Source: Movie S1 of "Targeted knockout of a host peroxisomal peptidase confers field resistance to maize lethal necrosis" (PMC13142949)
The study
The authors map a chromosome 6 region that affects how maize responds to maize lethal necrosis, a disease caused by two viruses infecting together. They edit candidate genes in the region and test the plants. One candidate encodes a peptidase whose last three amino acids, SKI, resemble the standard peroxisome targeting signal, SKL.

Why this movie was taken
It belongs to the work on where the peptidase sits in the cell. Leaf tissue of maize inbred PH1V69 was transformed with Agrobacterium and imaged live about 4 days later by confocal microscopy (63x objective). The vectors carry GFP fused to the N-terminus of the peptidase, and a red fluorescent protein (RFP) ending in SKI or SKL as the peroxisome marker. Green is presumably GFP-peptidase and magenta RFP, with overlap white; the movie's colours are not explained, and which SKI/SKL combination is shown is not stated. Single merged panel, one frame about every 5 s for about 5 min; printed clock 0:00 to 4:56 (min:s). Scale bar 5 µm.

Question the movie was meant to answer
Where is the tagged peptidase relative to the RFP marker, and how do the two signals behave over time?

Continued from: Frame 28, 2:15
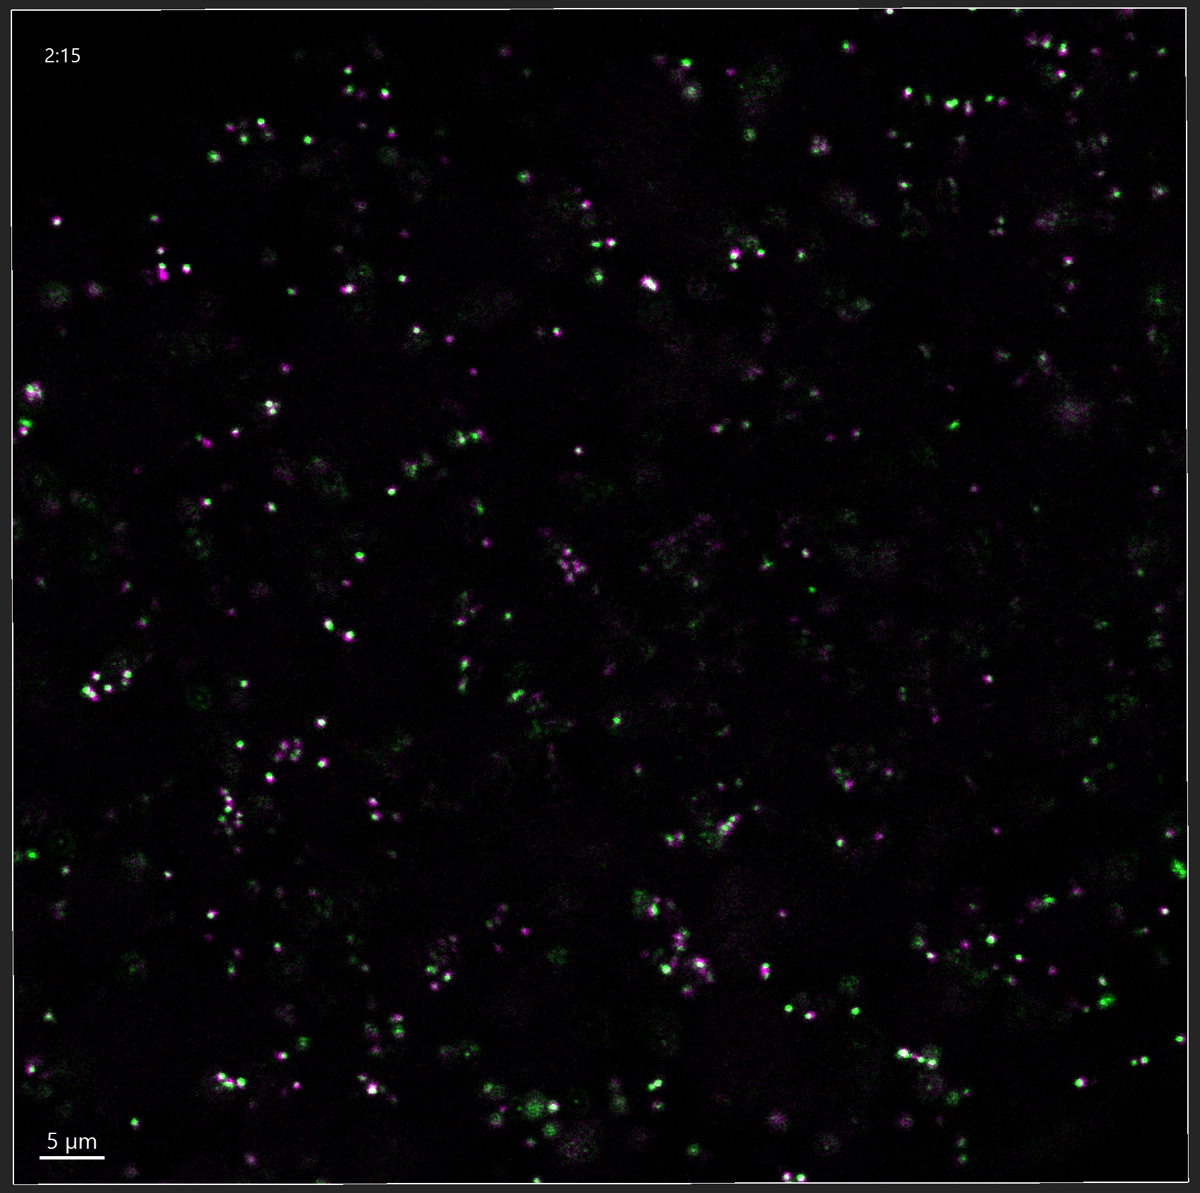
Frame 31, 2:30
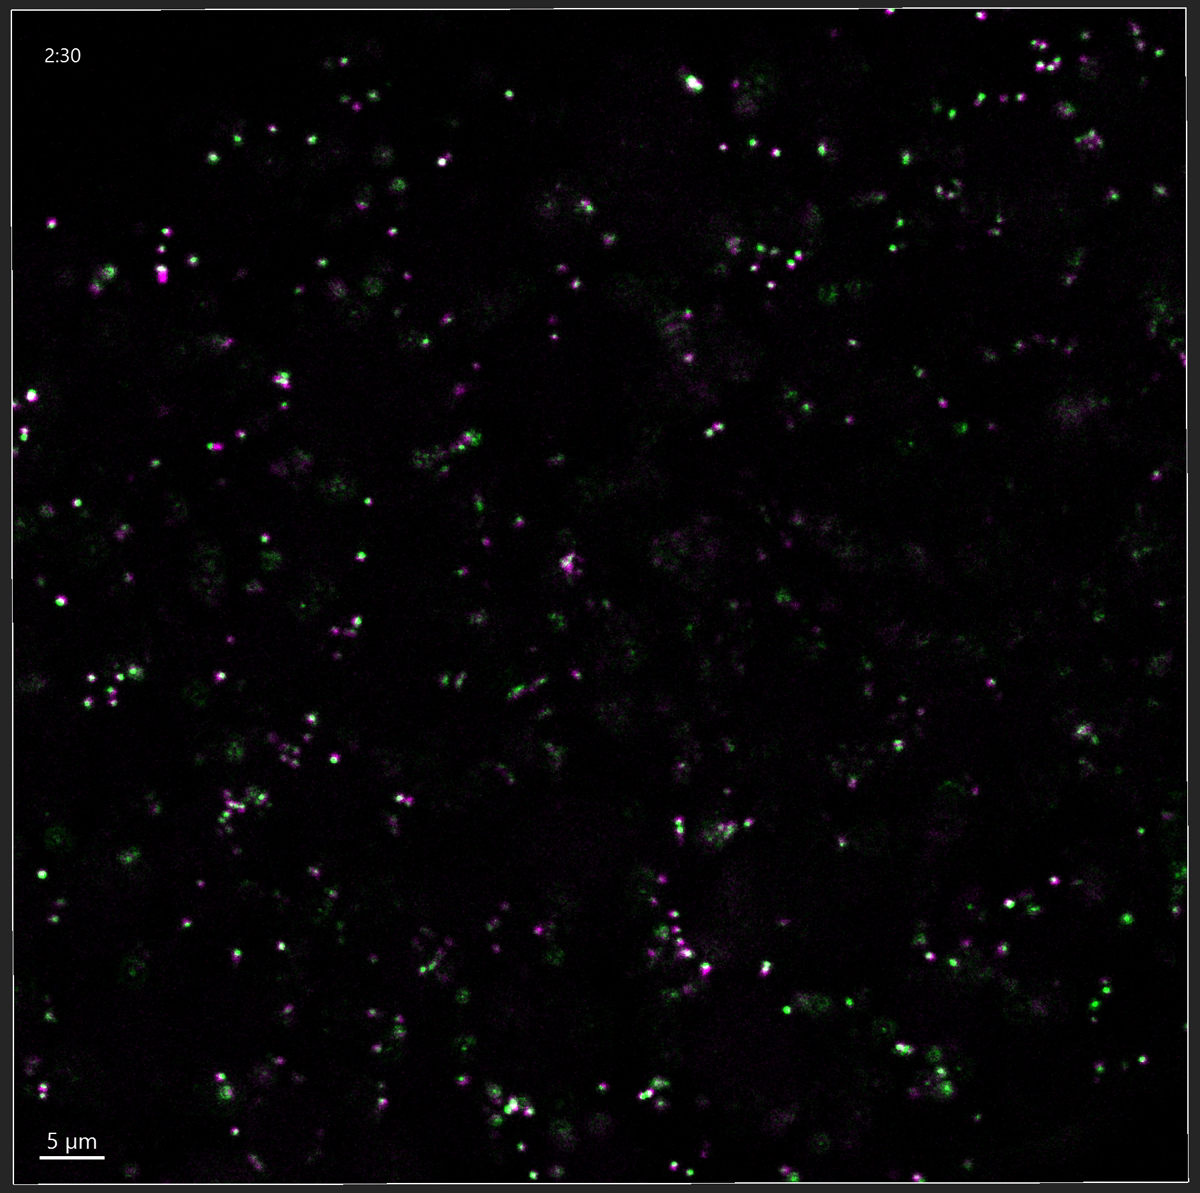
Peroxisomes can travel in company as well as singly. The tight trio described last time, or most of it, moves about 2.4 µm by 2:20 (roughly 0.5 µm/s), then stays compact and nearly still to 2:30. Two puncta about 4 µm away barely move. One fainter body lies near the trio's old position, and the cluster stops where an RFP-rich punctum had been, so one member may have stayed while another joined. A shared actin run or mutual adhesion could carry the cluster; a moving cytoplasmic strand could too, if it is very local.

The RFP-rich group near the centre draws in from about 2.5 µm across to under 2 µm without leaving its site, supporting loose confinement. It also looks more double-labelled as it tightens, too fast for import and more likely overlap or focus.

A GFP-rich punctum left of centre holds still throughout. A double-labelled one nearby holds until 2:25 and is gone from its site by 2:30; the punctum then seen about 2 µm away more likely came from another that had appeared closer by at 2:25. No diffuse signal builds up.

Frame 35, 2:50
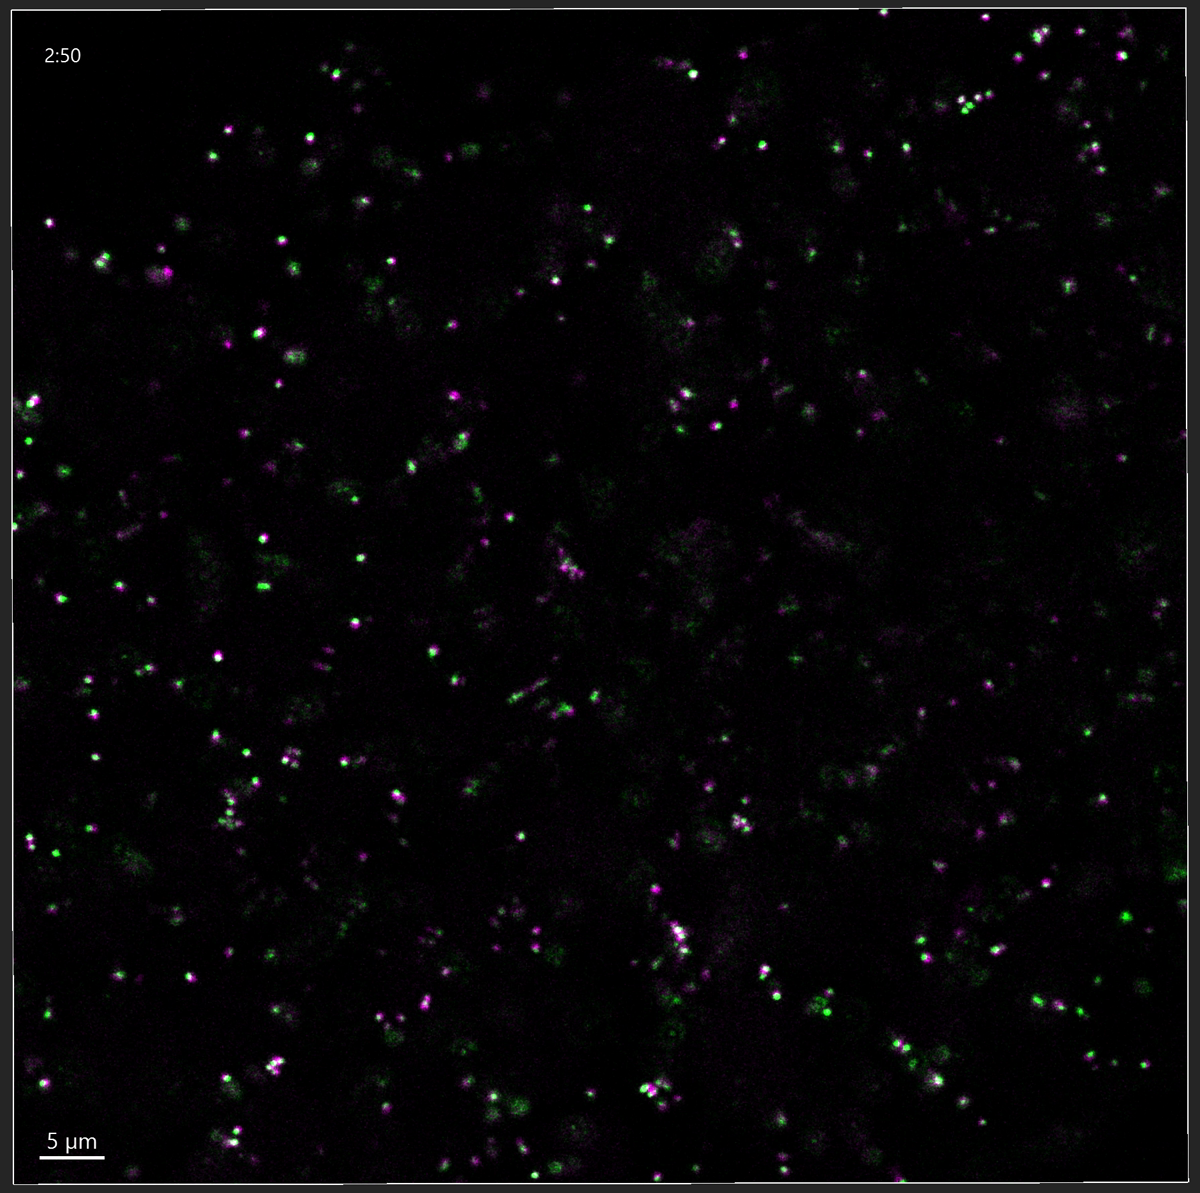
The peroxisomes now show both coordinated transport and local confinement. A compact double-labelled cluster in the upper-left tissue, probably the travelling trio, holds until 2:35, then moves about 1.5 µm by 2:45 before pausing. A smaller double-labelled neighbour about 2 µm away moves the same way at the same time, while puncta farther off stay fixed. Mutual adhesion explains this poorly across such a gap; a shared actin bundle or a locally moving cytoplasmic strand is likelier.

The RFP-rich group near the centre reopens into a short slanting chain without leaving its site, and looks less double-labelled again. This reversal supports confinement, with overlap or focus altering apparent cargo. Farther left, a double-labelled group spreads from about 4 to 7 µm across.

An RFP-dominated punctum sharpens from a blur by 2:35 and stays put with little GFP, so marker-rich bodies persist even in focus. The stationary GFP-rich punctum left of centre still has not moved.

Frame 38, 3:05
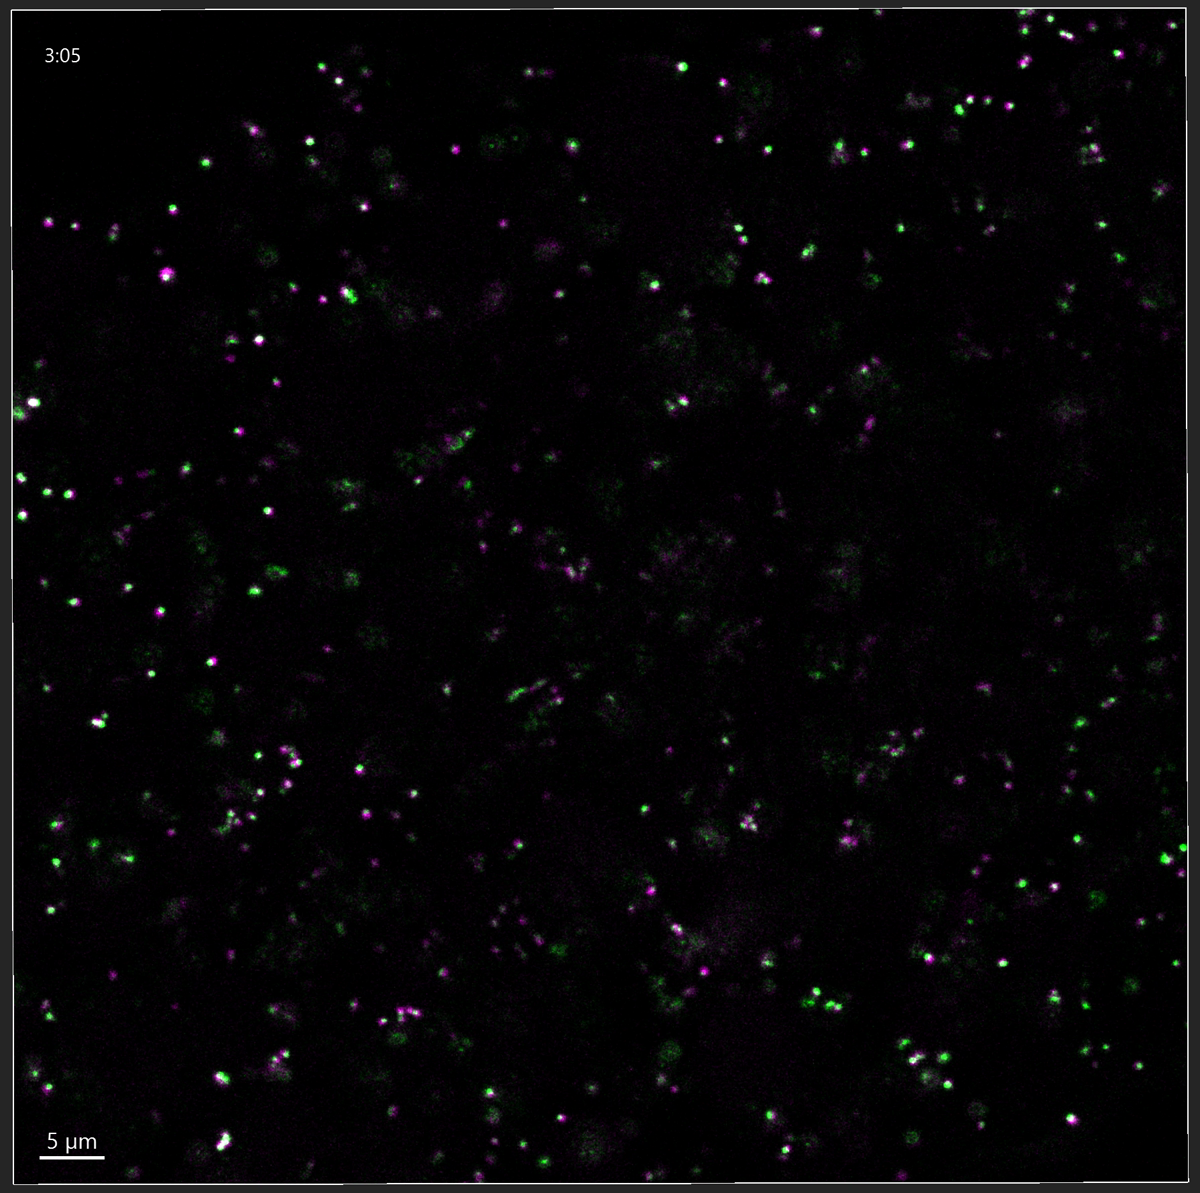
The compact cluster followed since 2:15 now makes its longest run. In the upper-left tissue it moves about 3.2, 2.2 and 1.8 µm in successive intervals (roughly 0.6 falling to 0.4 µm/s), about 6 µm net by 3:05, turning gradually but not reversing. It looks blurred and GFP-rich on the way, then resolves into a GFP-rich punctum touching a double-labelled one, so more than one organelle is probably still travelling together. The small neighbour that had stepped with it in the last interval stays within about 0.3 µm of its place this time. A moving strand carrying both is therefore less likely, and myosin-driven travel of the cluster itself more so, though no actin is labelled.

Closer to the tissue edge, an RFP-rich body and a double-labelled neighbour close from about 1.3 µm at 2:55 to an unresolved, offset spot at 3:05. Touching organelles can thus produce the side-by-side signals seen since the start; fusion is not shown. Lower down, several double-labelled puncta gather into a knot about 1 µm across.

Another double-labelled peroxisome blurs at 3:00 and sharpens in place by 3:05, with both proteins, fitting movement through focus.

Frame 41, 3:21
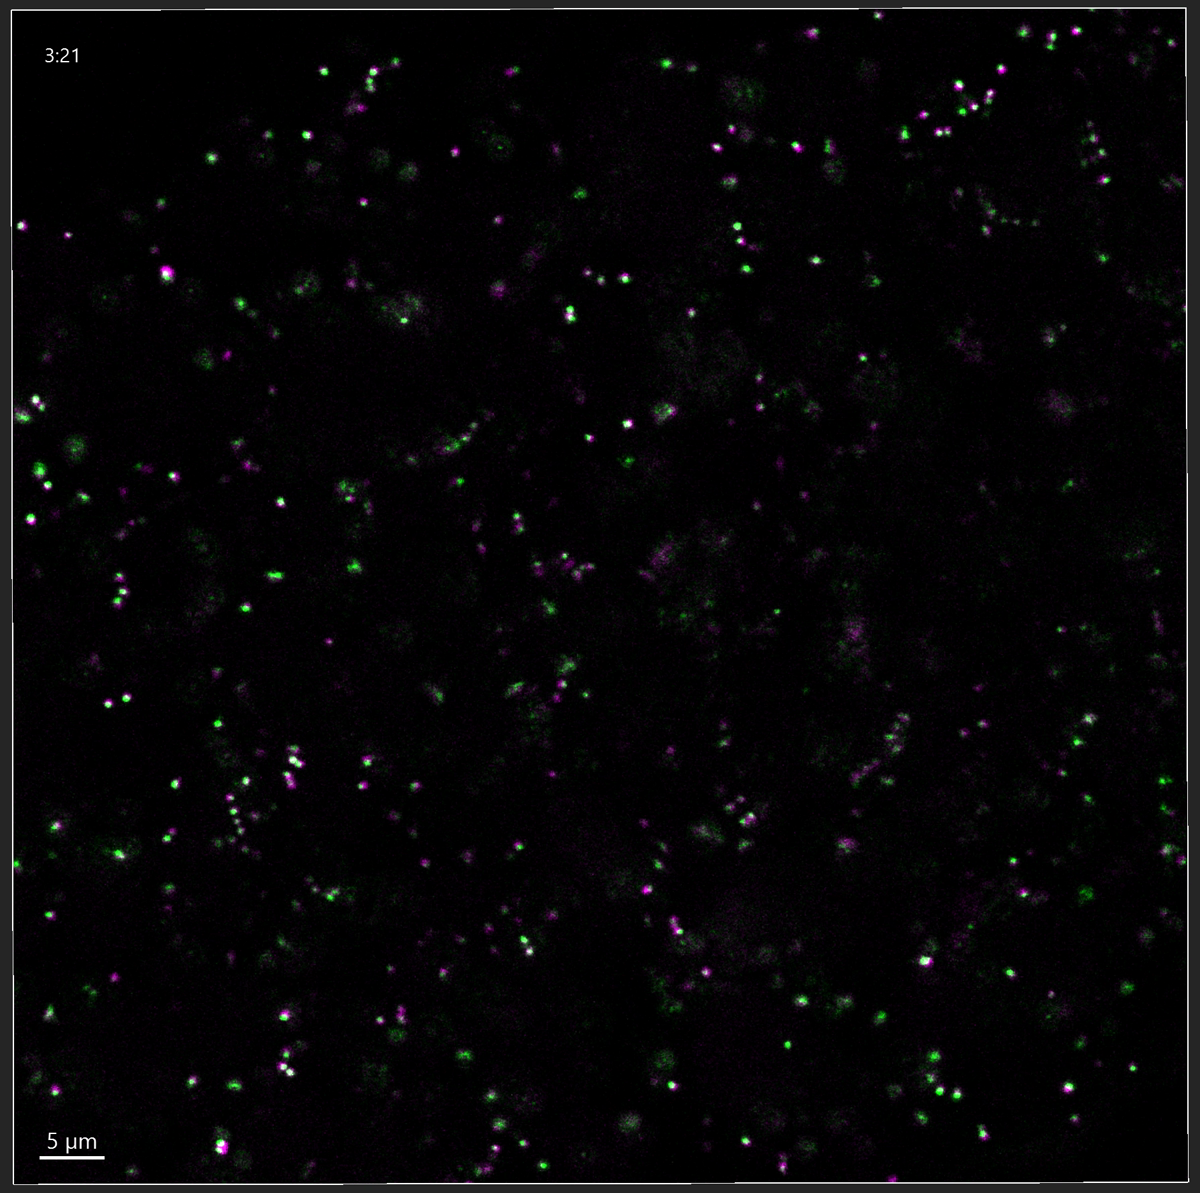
Peroxisomes continue to make and break contacts, each keeping its GFP-peptidase and RFP marker. In the lower-left tissue, two touching double-labelled organelles drift together, still in contact at 3:15, then part to about 1.5 µm by 3:21. Both were already distinguishable at 3:05, so release of contact is likelier than fission.

About 8 µm away, the reverse happens. A double-labelled organelle closes on a nearly stationary partner, from about 4.4 to 1.2 µm, with its fastest step (roughly 2 µm) between 3:10 and 3:15. By 3:21 a third joins in a column about 2 µm long. One partner moving while the other waits again suggests individual actin-myosin engagement followed by tethering or stalling, though neither is labelled.

At larger scale, peroxisomes near the upper-right tissue edge regroup from a short row into a slanting band about 9 µm long, perhaps along a cytoplasmic strand. The RFP-rich group near the centre spreads without leaving its site. A GFP-rich body left of centre also stays fixed, gaining no clear RFP, so its identity remains open.

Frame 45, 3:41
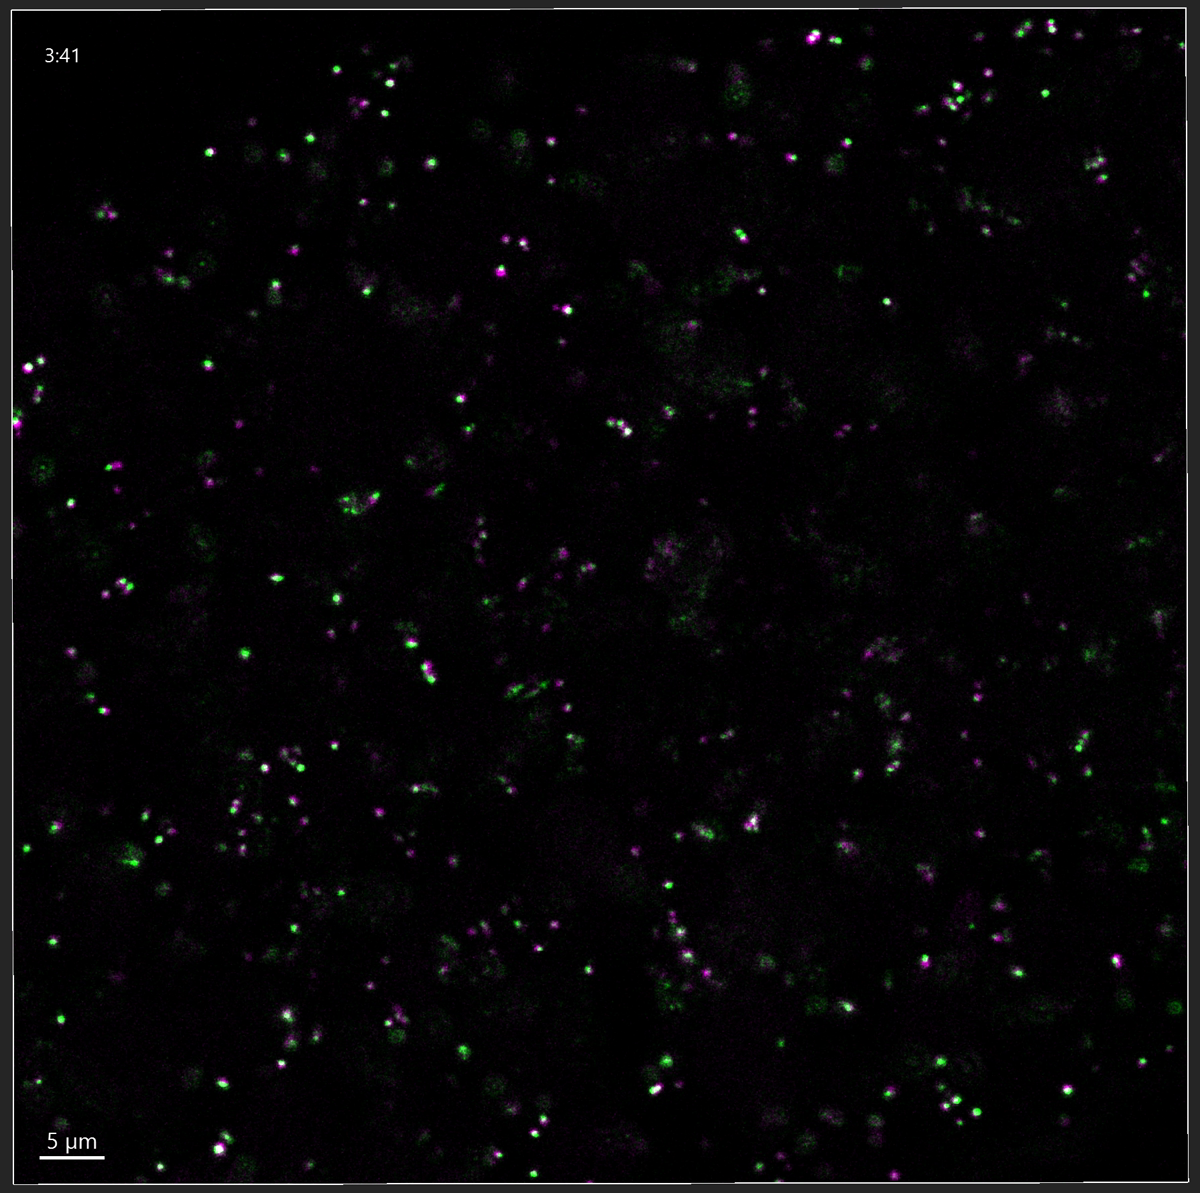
Peroxisomes take coordinated but local steps. In the left half of the tissue, a double-labelled organelle and a GFP-rich one 9-10 µm away move about 2.7 and 2.9 µm in broadly the same direction between 3:26 and 3:31, then nearly stop. The fixed GFP-rich body between them does not follow, so whole-leaf drift cannot explain this. Parallel actin tracks or moving cytoplasmic strands could, and coincidence is quite possible at such a distance. The fixed body now shows overlapping RFP, as does the GFP-rich traveller. Ten to fifteen seconds is short for import, so a focus change or a touching partner is likelier; both bodies are now better candidates for peroxisomes.

The pair that parted by 3:21 closes to about 1 µm at 3:36 and reopens to 1.5 µm, suggesting loose association. To their right, a blurred body sharpens into two touching double-labelled puncta by 3:31; a GFP-rich punctum lies close by at 3:41. Entry into focus explains this more simply than fission. The upper-right band has broken up, leaving a tighter group, so that alignment was temporary too.

